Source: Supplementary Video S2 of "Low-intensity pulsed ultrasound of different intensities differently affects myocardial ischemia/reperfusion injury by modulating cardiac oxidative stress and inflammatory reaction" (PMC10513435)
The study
The authors apply LIPUS at 0.1, 0.5 or 2.5 W/cm², or a sham treatment, to rat hearts and to cultured human pluripotent stem cell-derived cardiomyocytes (hPSC-CMs), with or without ischemia/reperfusion (simulated in culture by 3 h of hypoxia, then normal oxygen). They measure injury, cell death, oxidative stress and inflammation.

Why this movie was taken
It is one of eight videos, one per culture group. This is the C-LIPUS0.1 group: control cells kept in normal oxygen (sham for simulated ischemia/reperfusion) and given LIPUS at 0.1 W/cm² (1.0 MHz, 20 min a day on Days 1, 3 and 5) through the culture baseplate. Single panel, transmitted-light microscopy, greyscale, with no fluorescent marker or stain described. Scale bar 100 µm. No clock is printed; the frame interval, duration and day of filming are not stated. The authors use the cells' pulsation as an indication of viability, alongside a CCK-8 assay.

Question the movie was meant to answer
What do the cells look like, and do they pulsate (if so, how, and how in step with each other) after this treatment?

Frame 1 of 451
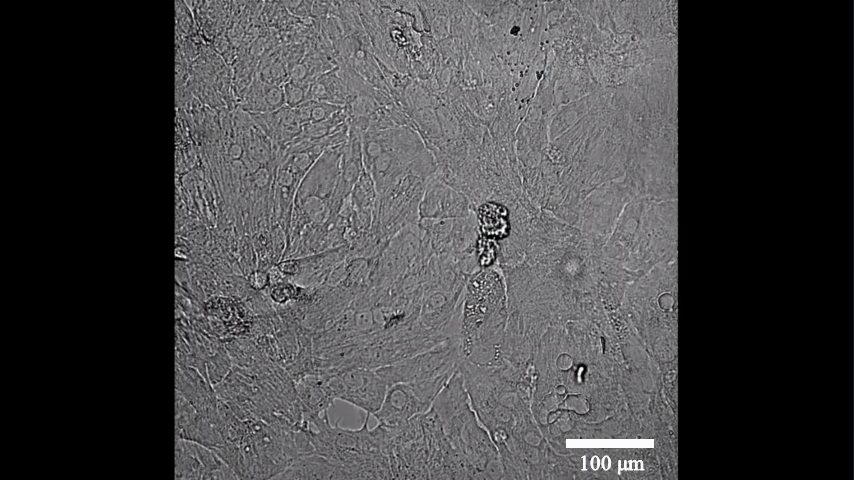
These human stem cell-derived cardiomyocytes have spread into a nearly confluent, flat sheet, the arrangement that lets them work as one tissue. In such cultures generally, pacemaker-like depolarisation opens L-type calcium channels, the calcium entry triggers more release from the sarcoplasmic reticulum, and myosin shortens the myofibrils until SERCA and the sodium-calcium exchanger clear the calcium. Gap junctions pass the action potential between neighbours, while adherens junctions and desmosomes transmit the pull, so a coupled sheet beats together. The movie asks whether cells kept in normal oxygen still do this after 0.1 W/cm² ultrasound, the lowest dose.

The sheet looks largely intact: cells meet along thin refractile borders, many show round, smooth nuclei, and fine parallel striations run through the cytoplasm, probably myofibril bundles or stress fibres, though no stain confirms this. One small cell-free gap remains near the lower edge. A few rounded, highly granular bodies sit on or among the flat cells, and the vacuolated cell touching the central pair may be degenerating; these are probably dead or dying cells and debris, common in such cultures and not attributable to ultrasound from this frame. A still image cannot show beating, so contraction and synchrony remain open.

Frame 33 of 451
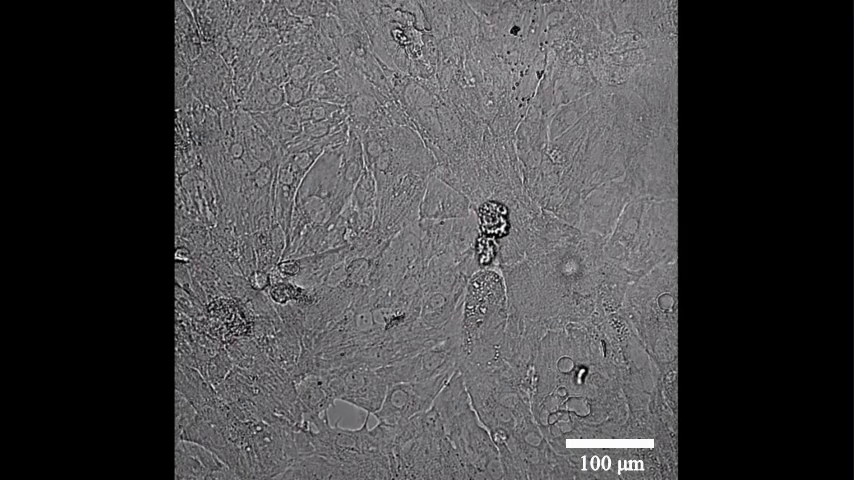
The cell sheet is mechanically active. Early in this interval, the flat region to the right of the vacuolated cell appears to relax from a contraction already under way in the first frame. The dark rod and vesicles at its lower-right side move about 3 µm outward, while the central dead bodies shift slightly the opposite way. On the left, the granular mass first moves about 1-2 µm further outward, then returns about 4 µm inward. Nearly all of this is complete by about frame 12, and positions then hold. Stage drift would have moved everything together; here separate regions move in different directions and the cell-free gap hardly moves. The debris is probably carried passively by the sheet beneath it.

The likely cause is calcium being cleared back into the sarcoplasmic reticulum and out of the cell, so that cross-bridges detach and stretched neighbours recoil, followed by a diastolic pause. The left-hand cells recover a few frames after the flat region, so relaxation is not simultaneous everywhere. With no full cycle seen, rhythm and synchrony remain open.

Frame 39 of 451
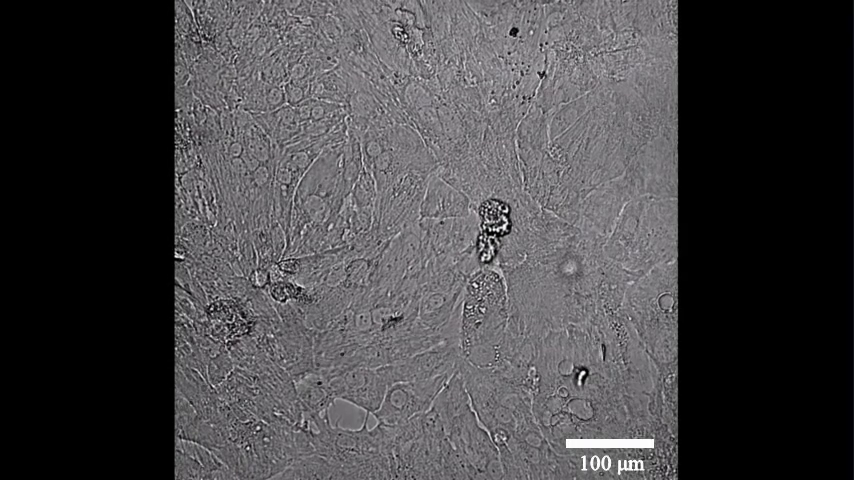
The sheet begins a new contraction here, ending the pause. Between frames 36 and 37 the cells shift abruptly, over nearly the whole field at once. The central dead bodies are carried about 2-3 µm away from the dark rod and vesicles, which move about 1.5-2.5 µm the opposite way, so the flat region between them is slightly stretched at first. The granular mass on the left moves nearly 2 µm toward the centre, while debris left of the vacuolated cell moves about 2.5 µm away from it.

A fast onset fits an action potential and calcium release engaging cross-bridges within a few frames. Opposed displacements suggest several contracting regions pulling on each other through their junctions, with onset in the same frame on both sides hinting at electrical coupling. The flat region probably develops force later than the cells around it, or more weakly. The vacuolated cell's lower outline becomes clearer, perhaps because the sheet pulls on it or changes height. A focus change alone would not produce opposed shifts. Relaxation has not followed yet, so beat length and regularity remain unknown.

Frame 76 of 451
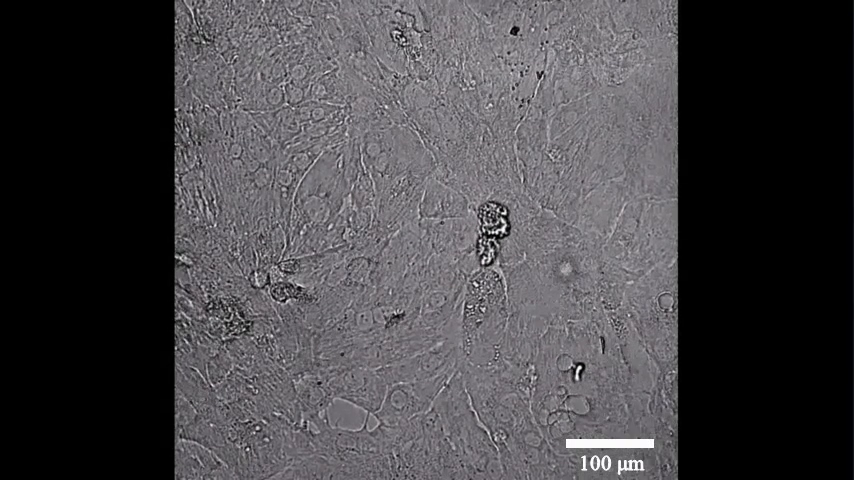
The sheet completes a beat, rests, and is well into the next one. Between frames 39 and 44 the flat region beside the vacuolated cell shortens: the central dead bodies and the dark rod and vesicles below it come about 5 µm closer together, passing about 4 µm inside their resting spacing. By frame 48 the rod is back, and the cells then stay nearly still until about frame 70, as expected if calcium is cleared, cross-bridges detach and the cells enter diastole. The granular mass on the left moves about 3-4 µm outward and recovers at about the same time.

The displacement at frame 39 was therefore brief, and probably this region being stretched by neighbours that developed force first. Such a sequence suggests mechanically joined cells activating slightly out of step, from conduction delay or uneven contractility, although passive pulling could produce the same pattern.

A new beat starts at frames 70-72, about 35 frames after the last. The rod first jumps nearly 5 µm outward at frame 72, then by frame 76 lies about 3.5 µm inside its resting position. The same stretch-then-shorten order appears twice, although no rate can be given without a frame interval.

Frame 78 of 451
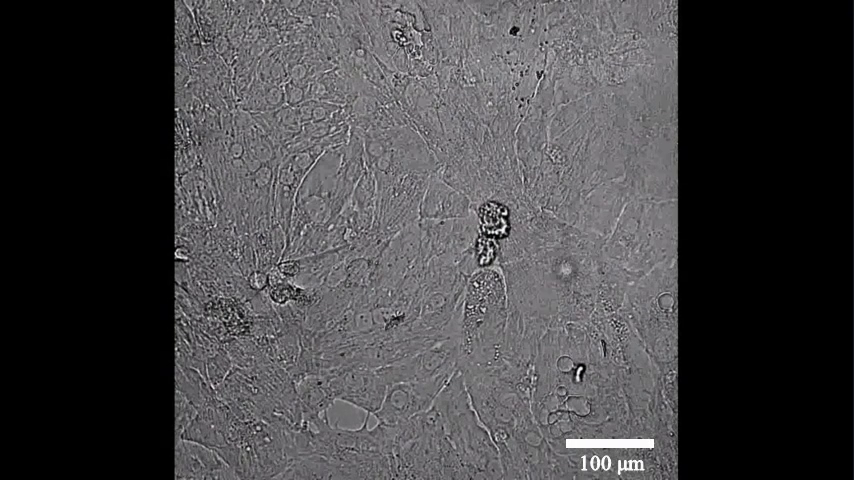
The sheet is relaxing from the beat that began at frames 70-72. In two frames the dark rod moves about 3 µm outward, back to within a fraction of a micrometre of its resting place, while the central dead bodies are still about 1 µm from theirs. The round body near the right edge stays in place, which argues against stage drift. The flat region beside the vacuolated cell has therefore shortened and almost regained its resting length, as its cells clear calcium and their cross-bridges detach.

The left-hand cells lag behind. The granular mass there is still about 2.5 µm outward, further than at frame 76, so its contraction outlasts that of the flat region. Later activation, slower calcium removal or recoil pulled by other cells could explain the delay. Both regions entered the beat together, so this difference lies in how force develops and decays rather than in whether they beat.

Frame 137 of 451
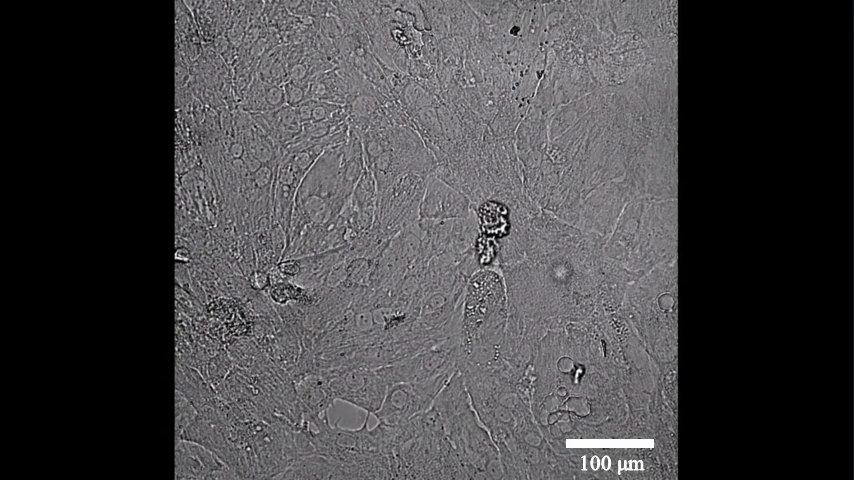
The sheet finishes relaxing, rests, makes one full beat and rests again. The granular mass on the left returns to its place by about frame 84, and through frame 111 the cells hold still. At frame 112 a new beat begins, about 40 frames after the last. The dark rod jumps nearly 5 µm outward, away from the central dead bodies, so the flat region beside the vacuolated cell is stretched; by frames 117-119 the rod lies about 3 µm inside rest, so the region has shortened. It is back by frame 123, and the sheet is still through 137.

Short contraction between long pauses fits a calcium transient that is cleared well before the next action potential. The left-hand granular mass moves about 2 µm inward from frame 112, then up to 4 µm outward, and recovers by 123, so both sides take part in the same beat with onset in the same frame. That supports electrical coupling, though pulling through junctions could contribute.

The blurred round body right of the vacuolated cell creeps steadily about 7 µm without returning; it is probably out-of-focus material drifting in the medium, not contraction.

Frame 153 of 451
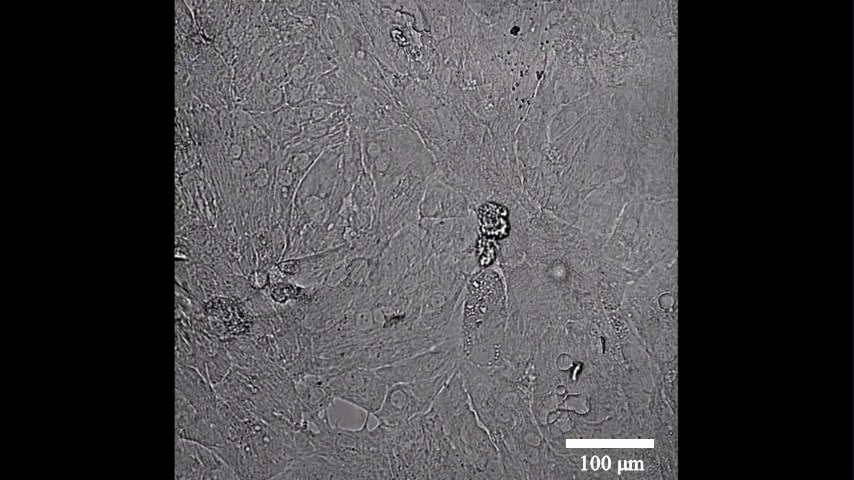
The sheet stays relaxed through frame 149, then starts another beat at frame 150 and is already shortened by 153. At frame 150 the dark rod and vesicles below the flat region beside the vacuolated cell jump about 3-4.5 µm outward; by 153 the rod has swept about 8 µm back, to 3.5 µm inside its resting place, while the central dead bodies move about 1.5 µm toward it. The flat region is thus stretched for only a few frames before it shortens, and such a sudden start after a pause fits an action potential triggering calcium release and cross-bridge pulling.

Beats starting near frames 37, 72, 112 and 150 are 35-40 frames apart, which makes a fairly regular pulsation likely.

The granular mass on the left follows its own two steps, about 2 µm inward at frame 150 and about 2.5 µm outward by 153. It starts and reverses with the flat region, so the two sides share one beat. Their near-simultaneous movement fits electrical coupling, but passive pulling remains possible. Relaxation from this beat is not yet visible.

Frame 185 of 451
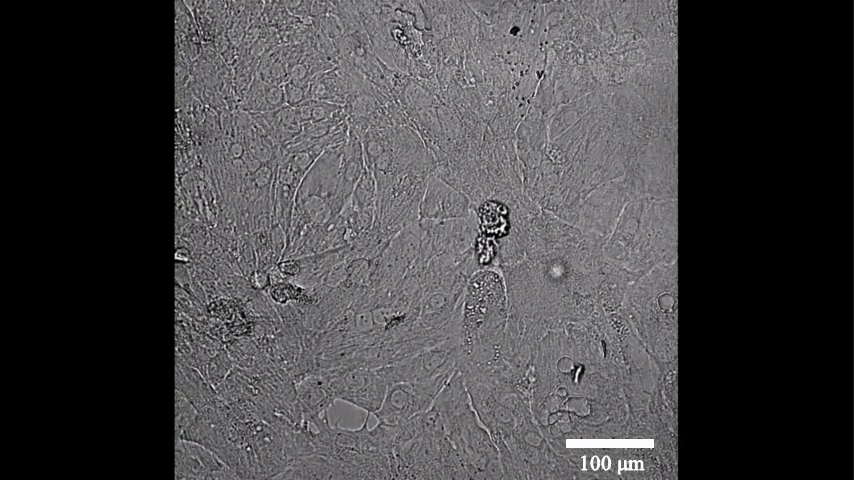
The sheet relaxes from the beat that began at frame 150 and then stays in diastole. The dark rod and vesicles below the flat region beside the vacuolated cell settle back outward by about 2.5-3.5 µm, much of it by frame 158, while the central dead bodies ease back more slowly, by about frame 164. As calcium is pumped back and cross-bridges detach, stretched neighbours and elastic cytoskeleton would restore this resting length.

The granular mass on the left reaches about 4 µm outward at frame 158, when the rod is already largely back, and returns by about 162. These cells complete the same contraction-relaxation cycle but a few frames later. Their opposite direction of travel suggests a second contracting area toward that edge, active at nearly the same time. This is compatible with electrical coupling, though passive pulling is not excluded. The cell-free gap shifts by only about 1 µm and keeps its shape, so strain is uneven across the sheet.

No new beat is evident through frame 185, 35 frames after the last onset, which is within the 35-40-frame spacing.

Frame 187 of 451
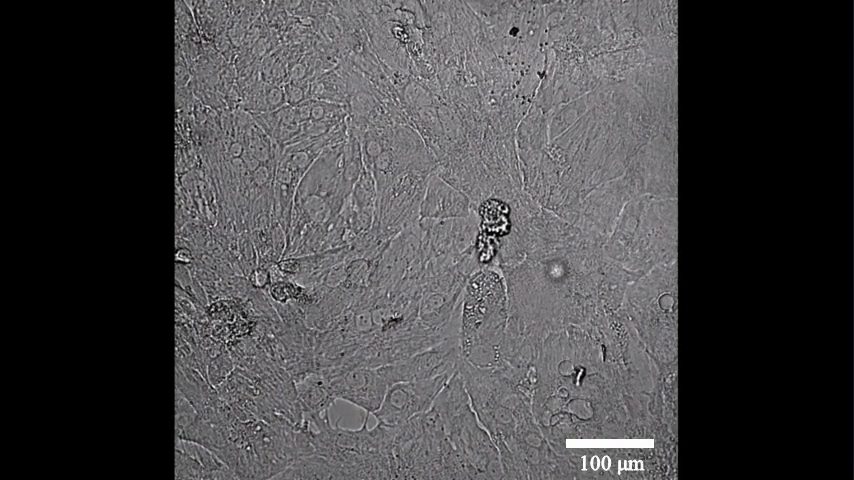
The sheet starts another beat here, with the flat region beside the vacuolated cell pulled longer at first rather than shortening. Between frames 186 and 187 the dark rod and the neighbouring vesicle move about 3.5-5 µm away from the central dead bodies, which themselves shift about 2.5 µm the opposite way. The debris left of the vacuolated cell moves about 3 µm, mostly away from that cell, and the granular mass on the left moves about 2.5 µm toward the centre, while the blurred round body hardly moves, so stage drift is unlikely. Most of the sheet moves in this one step.

Cells around the flat region have probably received the action potential, released calcium and begun pulling through their junctions before it develops comparable force. Late activation or weaker contractility could explain that.

The vacuolated cell's lower border becomes clearer, as at frame 39, perhaps from stretch or a focus change. This beat comes about 37 frames after the last onset, supporting fairly regular pulsation; shortening of the flat region has yet to follow.

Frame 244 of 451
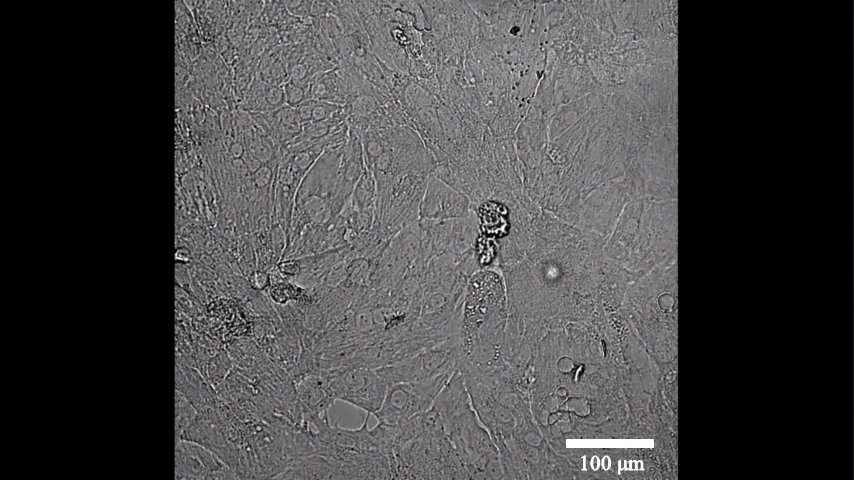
The sheet completes the beat of frame 187, rests, beats once more and rests again, and in both beats the flat region beside the vacuolated cell shortens after its brief stretch. By frames 192-194 the dark rod has swept from 5 µm outward to about 3 µm inside rest, toward the central dead bodies; it is back by 198. The sheet then holds still to about frame 222. At frames 223-225 the vesicles move about 3 µm outward and the rod about 2 µm, by 228-231 the rod is about 3 µm inside rest, and by 235 it has returned.

Passing beyond rest is hard to explain by recoil, so the cells here probably pull with their own cross-bridges, or are compressed by neighbours, before calcium is cleared and resting length is restored.

The roughly 37-38-frame spacing supports regular pulsation. In both beats the left-hand granular mass first moves about 2 µm inward, then about 4 µm outward, and recovers two or three frames after the rod. Shared onset with staggered recovery suggests one coordinated beat with regional differences in force or relaxation, though electrical synchrony is not measured.

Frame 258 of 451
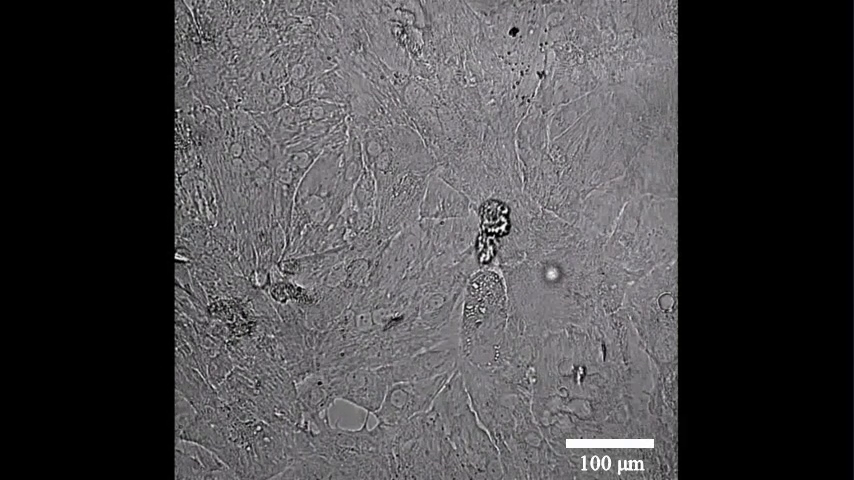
The sheet stays in diastole through frame 257, then starts another beat at frame 258. Until then the nuclei, dead bodies and debris hold their positions, so the cells stay at resting length. In one step the central dead bodies move about 1.5 µm away from the flat region beside the vacuolated cell, the dark rod and vesicles move about 1.5-2 µm the other way, and debris left of the vacuolated cell shifts about 2 µm away from it. The granular mass on the left moves about 2 µm toward the centre, as at earlier onsets. The cell-free gap and the blurred round body hardly move, which argues against stage drift. The likely cause is a new action potential releasing calcium, with contracting areas on different sides pulling against each other and stretching the flat region.

The vesicles near the rod fade and fine texture smears, including among the right-hand cells. Motion, a small focus change or compression could do this, so it does not prove that those cells contract.

Counting from the onset at frame 37, six intervals average about 37 frames, strengthening the case for regular pulsation. Relaxation is not yet visible, and electrical synchrony remains unproven.

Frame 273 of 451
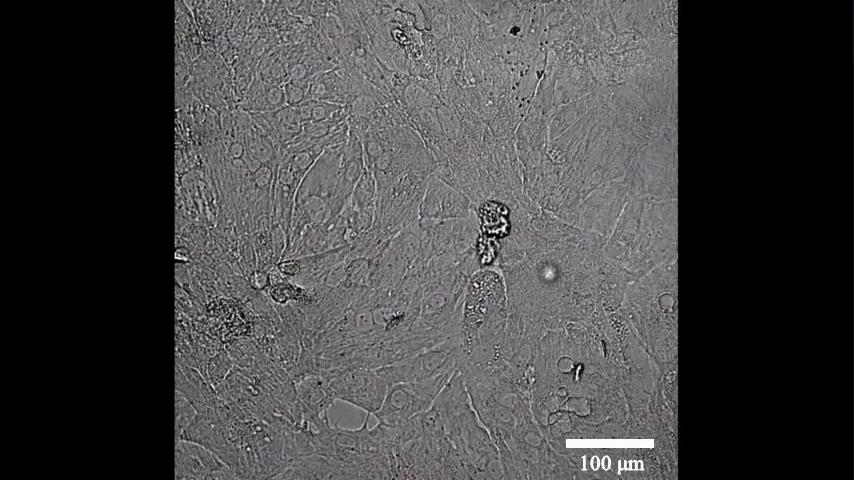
The sheet finishes the beat of frame 258 and returns to rest, and the flat region clearly shortens on the way. Frame 263 still holds the stretched arrangement, but by frame 265 the dark rod has moved about 4 µm toward the central dead bodies, and at frame 267 it lies about 3.5 µm inside its resting place. The spacing between rod and dead bodies is then about 4 µm below rest. Recoil alone would stop at rest, so the cells of the flat region probably pull with their own cross-bridges, although compression by neighbours is not excluded. By frame 271 the rod is back, and by 273 the cells are close to resting length, as calcium is cleared and cross-bridges detach.

The granular mass on the left travels about 3-4 µm outward, furthest near frames 269-270, and is back by 273, a little after the rod. Both sides started in the same frame and relax within a few frames of each other, which strengthens the case for coordinated beating, though passive pulling could link them.

The vesicle beside the rod reappears intact, so its earlier fading was optical or motion-related, not loss of structure.

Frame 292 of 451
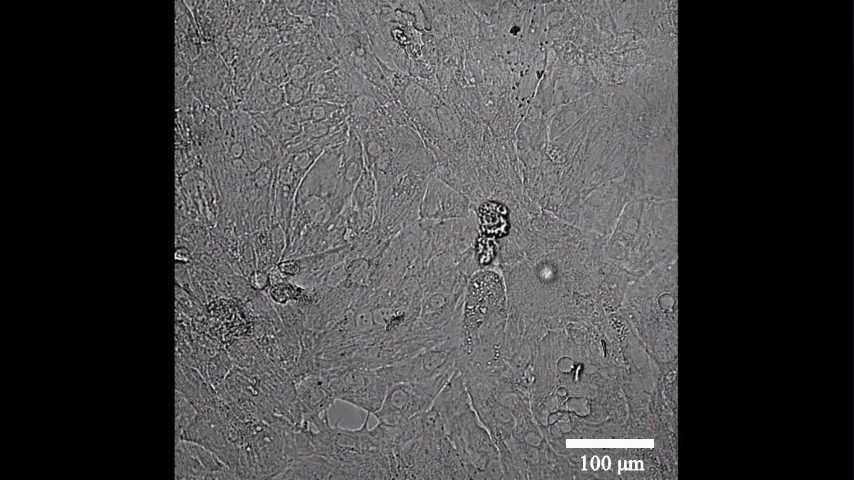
The sheet stays in diastole throughout this interval. The central dead bodies, the vacuolated cell's granules and the rods beside the flat region hold almost the same positions as at frame 273, and the left-hand nuclei and debris do not shift measurably. Such a still pause suggests that cytosolic calcium has fallen and the myofibrils are off, with the resting length set by elastic cytoskeleton and junctions to neighbours. It also shows that the cells spend most of each cycle relaxed, with no extra twitches or sustained contracture here.

The last beat began at frame 258, so the next is due at about frames 293-298 if the rhythm holds; no onset is visible by 292.

Only the blurred round body keeps creeping, by about 2-3 µm toward the vacuolated cell, while the cells beneath stay still. This supports the earlier reading that it is loose material drifting in the medium.

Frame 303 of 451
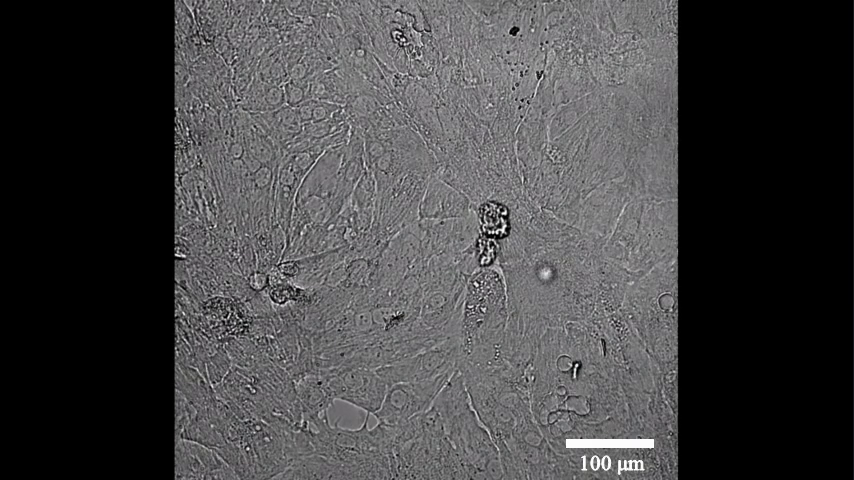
The sheet fires its next beat at frames 297-298, and by frame 303 the flat region is relaxing while the left-hand cells are at their peak. At frame 298 the vesicles beside the flat region jump about 3.5 µm outward and the dark rod about 2 µm, away from the central dead bodies, which move about 1.5 µm the other way. By frame 301 the rod and vesicles have swept back, to about 1.5 µm inside rest, and at 303 the rod is within about 1 µm of rest.

Passing beyond rest, even slightly, is hard to explain by recoil. The flat region is therefore probably stretched briefly by earlier-contracting neighbours, then shortens as its own cross-bridges pull, as in earlier beats. Local conduction delay or slower force development could explain the order. The record repeats frames here, so the peak of shortening may be missed.

The left-hand granular mass moves about 2 µm inward at onset and lies about 4 µm outward at frame 303, so it contracts in the same beat but holds longer. Seven intervals since frame 37 average about 37 frames. Relaxation has yet to finish, and electrical synchrony remains unproven.

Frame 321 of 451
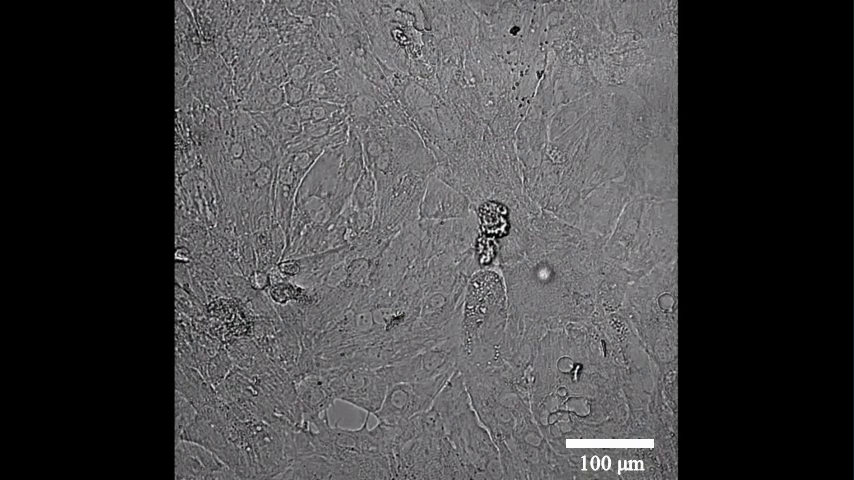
The sheet finishes relaxing from the beat that began around frames 297-298, then rests in diastole. Between about frames 306 and 309 the left-hand granular mass returns roughly 3 µm inward, and the cells then settle and hold still through frame 321. This fits calcium being cleared and cross-bridges detaching, so that elastic elements and junctions restore resting length.

The rod and vesicle beside the flat region settle outward by only about 1 µm, because most of their recoil was over by frame 303. The left-hand cells therefore relax several frames later, as they did in the beats of frames 72 and 150. Slower calcium removal, later activation or uneven tension could cause this. The visible contraction takes about 10-14 frames of a roughly 37-frame cycle, and the central dead bodies creep back for a few frames more, so the cells spend most of the cycle relaxed. No new onset appears; one is due near frame 335 if the rhythm holds.

